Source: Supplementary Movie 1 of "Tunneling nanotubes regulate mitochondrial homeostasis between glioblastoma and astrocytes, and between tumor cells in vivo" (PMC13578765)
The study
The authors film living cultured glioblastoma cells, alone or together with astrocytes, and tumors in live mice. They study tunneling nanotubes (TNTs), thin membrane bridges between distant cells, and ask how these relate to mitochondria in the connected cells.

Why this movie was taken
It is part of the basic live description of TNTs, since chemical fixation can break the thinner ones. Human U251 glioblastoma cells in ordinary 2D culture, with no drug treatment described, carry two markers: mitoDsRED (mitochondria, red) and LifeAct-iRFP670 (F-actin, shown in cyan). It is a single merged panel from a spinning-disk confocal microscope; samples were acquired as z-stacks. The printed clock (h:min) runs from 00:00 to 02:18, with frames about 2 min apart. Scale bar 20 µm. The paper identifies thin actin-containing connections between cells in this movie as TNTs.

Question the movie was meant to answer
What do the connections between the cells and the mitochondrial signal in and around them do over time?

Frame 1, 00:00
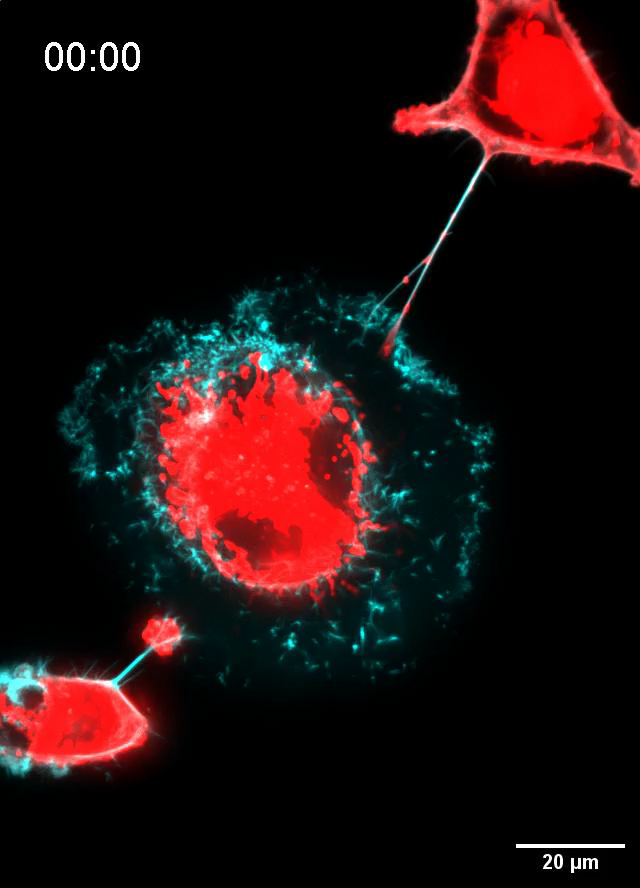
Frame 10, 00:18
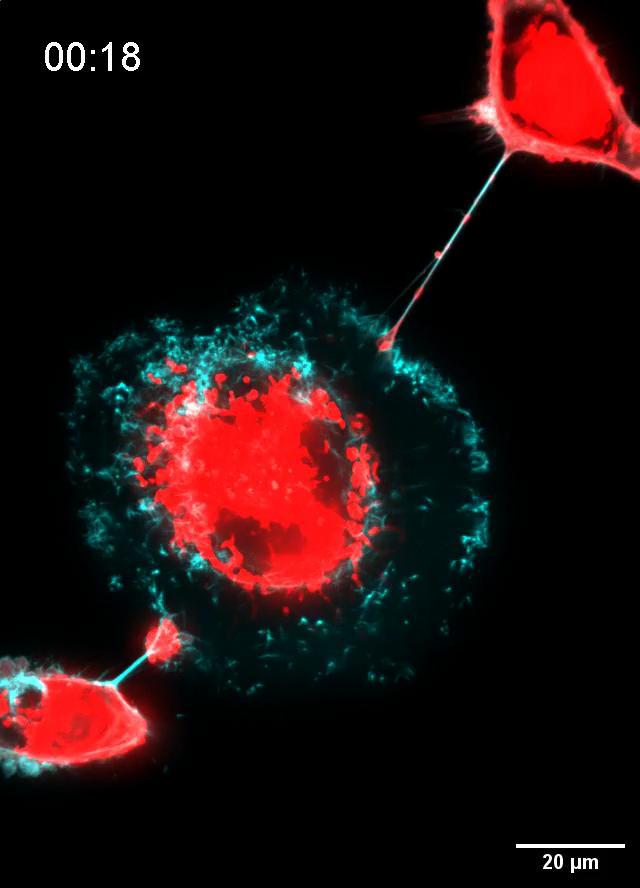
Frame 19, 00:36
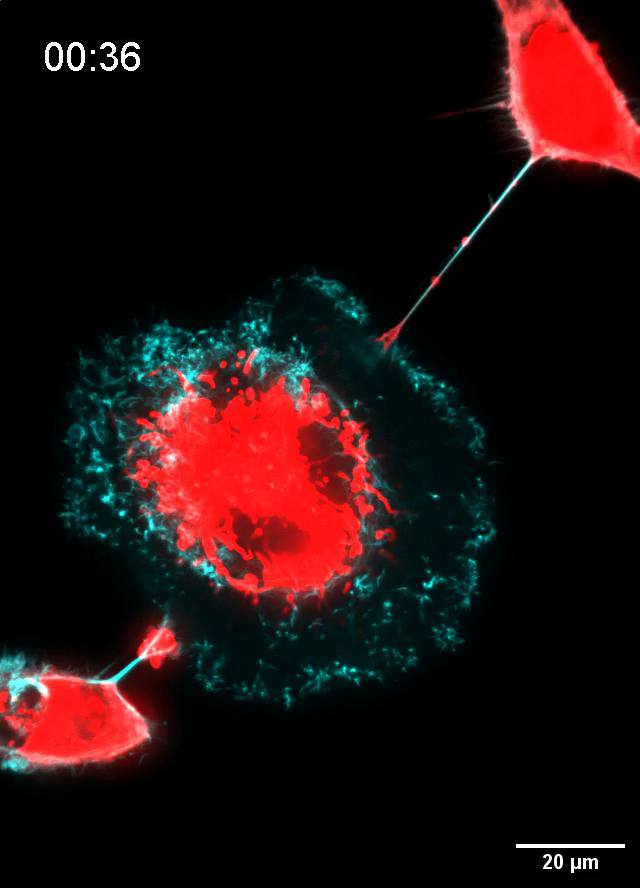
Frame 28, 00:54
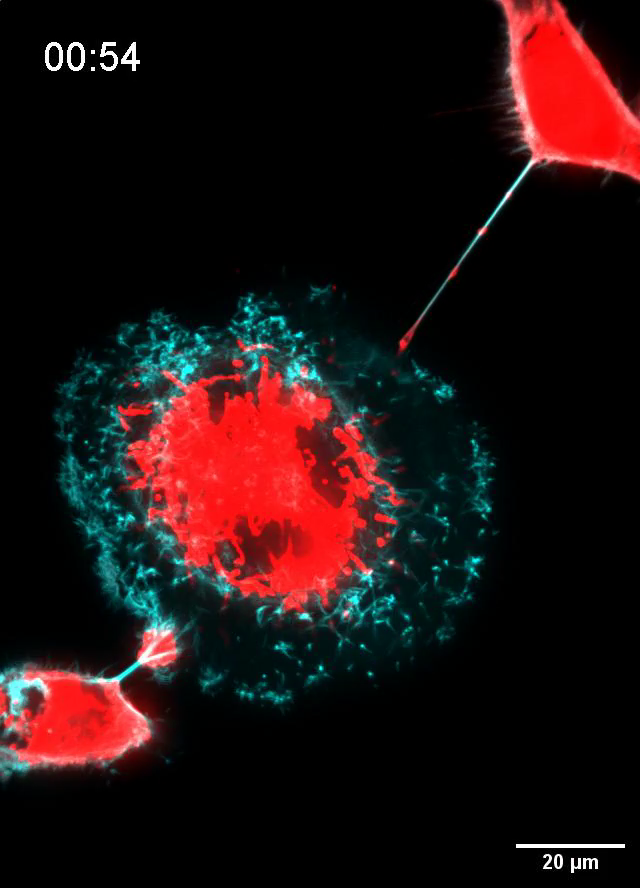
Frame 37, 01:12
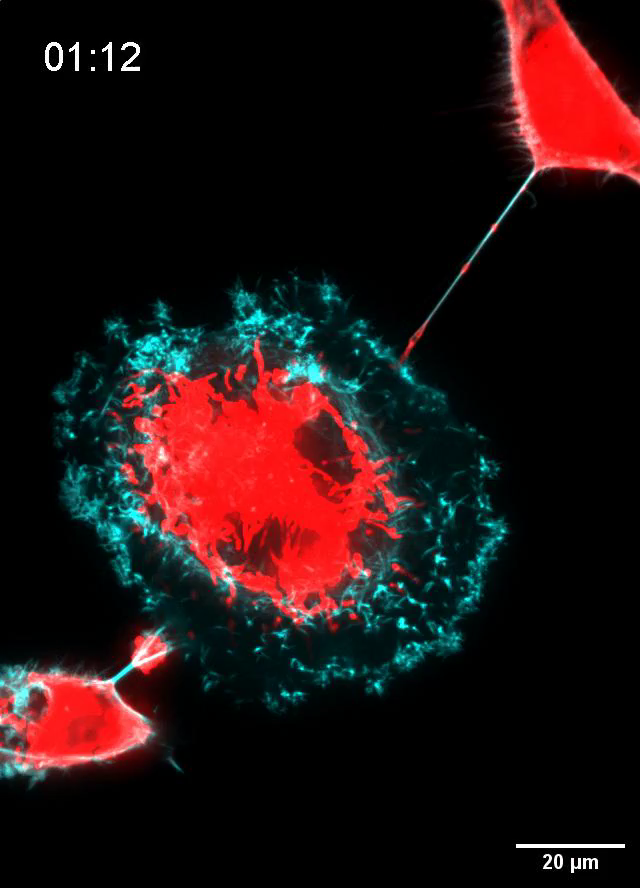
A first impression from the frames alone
Actin ruffles recur at the TNT foot roughly every 20 min and seem to sweep sideways past it. Seen: LifeAct is dense beside the foot at 00:00, 00:18, 00:42, about 01:04-01:06 and 01:26-01:30, with quieter frames between. The gaps are about 18, 24, 23 and 22 min. In several cycles an actin lobe first appears to one side of the foot (00:14, 00:34-00:38, 00:58), then lies at the foot and beyond it 4-8 min later, always in the same sense around the margin. The notes describe separate ruffles but no rhythm or direction. Known: excitable Rho-GTPase/PI3K-actin networks can make recurrent lateral cortical waves. Inference: the foot may be hit repeatedly by a travelling wave, or may act as a local pacemaker. This could pace foot remodelling: the foot splays near 00:36, then gathers and slides after the 00:42 pass. Five events are few, and the sheets sample every second frame.

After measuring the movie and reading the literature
Rhythmic actin bursts close in on nanotube foot
In one filmed cancer cell, the edge where a thin bridge from a neighbour lands filled with actin about every 22 minutes, and in four of four cycles it brightened on both nearby sides slightly before the landing point, instead of sweeping past in one direction.

The central glioblastoma cell is spread flat with an actin-rich margin, and a thin bridge from the upper cell lands on it. The first reader saw ruffles return at the bridge's foot about every 20 min and thought they swept sideways past it. What follows rests on one cell, one foot and four full cycles, and no test of cause was possible: bridge cutting, an edge indented without a bridge, faster imaging and more cells are all missing.

The rhythm is real in this cell. LifeAct beside the foot peaks near 2, 20, 42, 66 and 84 min, with several-fold contrast. Autocorrelation reaches 0.87 at 24 min and 0.77 at 22 min, beyond all 1000 simple noise surrogates. One adjacent sector with similar peak times is not significant, and a sector near the second bridge is weakly rhythmic at 32 min. It is not a global change: the rest of the margin is out of phase (r = -0.73) and mitochondrial sharpness does not follow, although the neighbouring lower cell correlates at lags of 4 min, which I cannot explain. A local lift of the ruffle toward the imaged volume remains possible, because the foot's red signal cycles too.

The one-way sweep is not confirmed. Half-rise and centroid timing agree on left-to-right movement in one of four cycles and on the reverse in one; by centroid alone two of four run left-to-right. Instead the foot brightens after both near flanks in four of four cycles, and in 15 of 16 combinations of cycle and band. Crops show two lobes with a gap at the foot that then fuse. A separate burst finder agrees in three of three bursts at the foot but did not score the fourth cycle. The lags are 0.7 to 4.5 min at 2-min frames, and points further out are sometimes later than the foot. A foot lagging its flanks argues against a local pacemaker.

My reading is ordinary lamellipodial cycling with a notch at the foot that is overrun last. The timing is seen; excitability, pinning and tension are untested, and notch shape alone could explain the delay. One foot-free stretch also carried a lateral wave.

None of five other movies opened can test this. The source text uses the movie for mitochondria in the bridge; its figure images were not available. Nearest known is PMC3914813, which covers lamellipodial cycles and lateral waves. What is left as new is their timing at a TNT foot: a modest new case of a known kind.

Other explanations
1. One travelling wave circling the cell: against, direction differs among the 4 cycles, both near flanks rise first in 4 of 4, and no continuous circling band is seen. For: centroid slopes run left-to-right in 2 of 4, and waves do occur elsewhere. 10%.
2. The foot as pacemaker: rhythm is strongest there, but a source should fire first and the foot lags its flanks in 4 of 4. A slower pacing role, or the foot fixing where the lamellipodium forms, is untested. 10%.
3. Focus or display change: against, other margin is out of phase and mitochondrial sharpness does not follow. For: foot red brightness cycles too, leading by about 2 min (r 0.74), so the ruffle may lift locally into the imaged volume; other-cell correlations at non-zero lag are not explained. Methods give z-stacks of about 7 um, but the projection used is not stated. 5-10%.
4. Random bursts read as rhythm: simple AR(1) surrogates argue against it, but there are four cycles and the sector was chosen after viewing. 10%.
5. Notch geometry: a receded edge is filled last as lobes advance beside it, with no mechanical action by the bridge. Not separable from pinning here. 40%, as the account of the delay only.

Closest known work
NEAREST: PMC3914813 (opened, passages): transient lamellipodia; cycles of about 10-12 min (about 18 min with myosin inhibition), lateral waves around spreading cells, explained by excitability. Same kind of event. Left as new: the roughly 22-min cycle located at a TNT foot and the foot lagging its near flanks, in one cell.
PMC10711657 (opened, passages): TNTs rarely emerge directly from lamellipodia (<2%) and Arp2/3 opposes TNTs; no ruffle timing at a foot.
PMC7380942 (opened, passages): Rac/Rho oscillations and propagating waves; about one RhoA burst per minute at the front. Much faster, no TNT.
PMC6705860 (opened, passages): microglial peripheral ruffles (about 6 s) and dorsal waves (about 2 min). No TNT.
PMC4900667 (abstract only): membrane tension limits actin assembly; a lead.
PMC2581916 (abstract only): edge-velocity modules with periodic contractions; a lead.
Searches for TNT foot with ruffles or waves found no match.

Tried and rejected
First foot angle (-40 deg) was wrong; replaced by a tracked foot. Foot displacement correlates with bursts (r about 0.5), but the tip is found by a red threshold and red dims in quiet phases, so sliding or splaying is not claimed. Shaft LifeAct anti-correlates after detrending, but the raw trace is mainly a steady decline, so dropped. Bead speed was not measured. Movie 10 gave no reliable edge trace and is not counted as a negative.

